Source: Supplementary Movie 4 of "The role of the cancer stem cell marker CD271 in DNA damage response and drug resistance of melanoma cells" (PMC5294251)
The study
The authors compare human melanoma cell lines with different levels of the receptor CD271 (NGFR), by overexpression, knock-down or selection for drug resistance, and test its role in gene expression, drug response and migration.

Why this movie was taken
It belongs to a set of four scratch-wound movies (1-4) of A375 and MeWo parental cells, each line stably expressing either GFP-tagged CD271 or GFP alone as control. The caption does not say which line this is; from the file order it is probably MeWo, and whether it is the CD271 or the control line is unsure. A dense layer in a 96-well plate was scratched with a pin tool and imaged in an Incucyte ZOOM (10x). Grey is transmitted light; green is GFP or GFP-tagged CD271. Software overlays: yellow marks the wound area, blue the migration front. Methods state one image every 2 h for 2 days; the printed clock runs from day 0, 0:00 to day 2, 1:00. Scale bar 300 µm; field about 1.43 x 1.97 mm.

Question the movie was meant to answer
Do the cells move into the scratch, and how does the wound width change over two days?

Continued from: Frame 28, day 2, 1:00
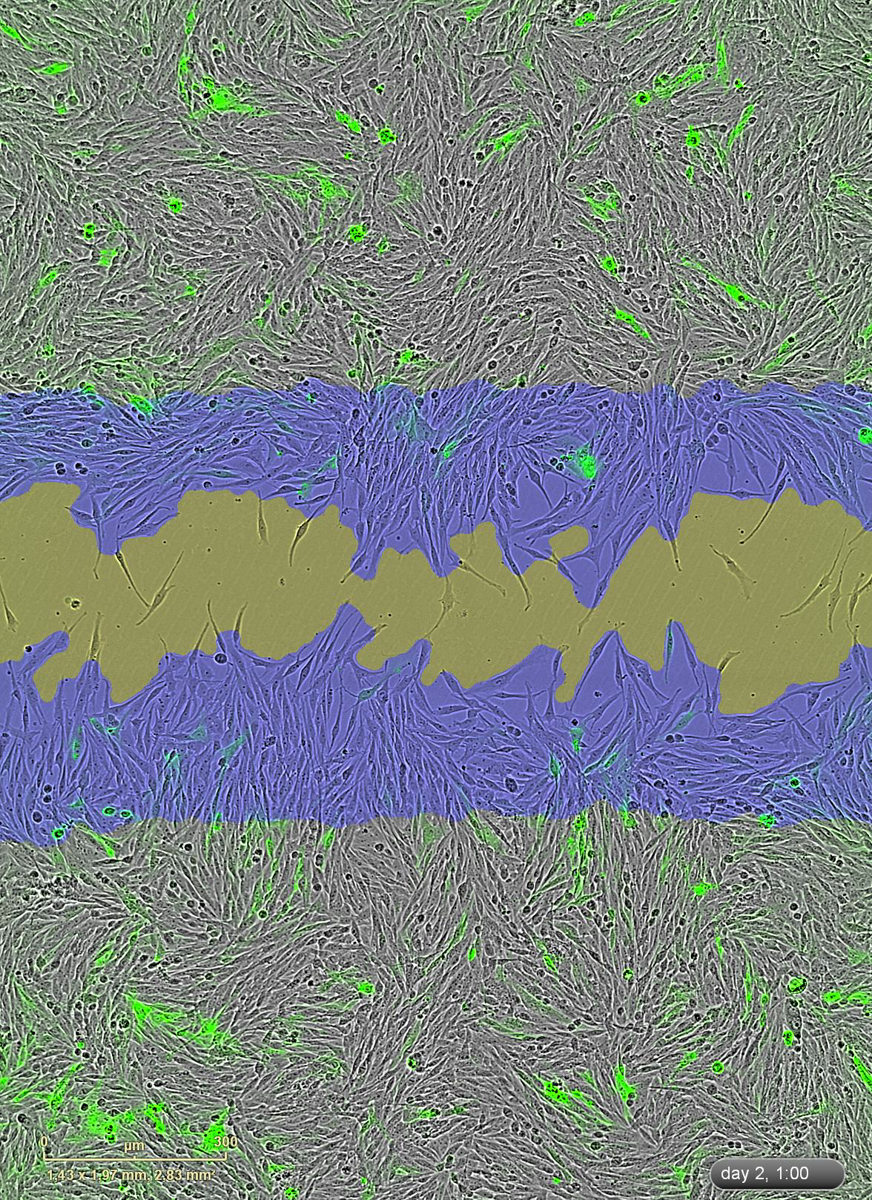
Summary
Melanoma cells facing bare plastic lose neighbours on one side, which in other cell types triggers polarisation and crawling by actin-driven protrusion, adhesion and contraction. Here the edge cells start slowly: they hardly advance in the first hour and narrow the wound from about 0.71 to 0.66 mm by 7 h. They then advance at a fairly steady rate of about 5 µm per hour per side, leaving gaps of roughly 0.58 mm at 15:01, 0.42 mm at day 1, 5:01, 0.34 mm at day 1, 13:01 and 0.22 mm at day 2, 1:00.

The front begins scalloped but cohesive. From about 19 to 23 h, long spindle cells reach ahead; one is wholly free at day 1, 0:00, and by the end a few lie free in the gap. Leading points stall and neighbours overtake them, so leadership passes between cells. Bright cells deep in the layer mostly stay put, so crawling near the edge drives closure. Division adds cells near the edge: rounded cells with a bar of aligned chromosomes and pairs of daughters appear there, for example at day 1, 11:01 and 19:01. In the last hour or two, processes from opposite margins first touch.

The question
The movie clearly answers its direct question: the cells do move into the scratch, from both sides, and close about 70% of its width in 49 h without finishing. The frames at day 0, 0:00, day 0, 15:01, day 1, 5:01 and day 2, 1:00 show this best. Late widths are less certain, because the software counts some scouts as wound and encloses some bare plastic as front. The movie shows some division but does not measure its share. In the sister film of similar spindle cells (Supplementary Movie 3), the gap closes only about 40% in the same time, from 0.64 to 0.38 mm. That is one well each, with a sparser starting layer there and unnamed constructs, so it cannot show what CD271 does. In other work, overexpressing CD271 sped up migration of A375 melanoma cells, and knocking it down in patient-derived melanoma cells slowed scratch closure (PMC5574914).

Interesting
First, the cells shift from a cohesive front to long scouts and a few free cells. Contacts may weaken or crowding at the edge may ease. I am confident of the change, unsure of the cause. Imaging N-cadherin at the front, or blocking it, would test this.

Second, the layer behind the wound becomes more finely packed, with slender cells aligned in local swirls by day 2, while rounded cells become fewer after a peak at about 9 h. Proliferation and crowding could align cells and steer followers. I am fairly confident of the pattern. Measuring orientation and nuclear density, with and without a division blocker, would test it.

Third, reporter brightness varies greatly between cells, and bright cells usually follow, only occasionally leading. The bright area also shrinks over two days, whereas in the sister film it is wider and grows, so silencing or overgrowth by dim cells is possible. Uneven expression could dilute any CD271 effect in whole-well widths. I am sure of the unevenness, but leadership rests on few cells. Tracking bright and dim cells in identified CD271-GFP and GFP wells, with a nuclear marker, would test it.

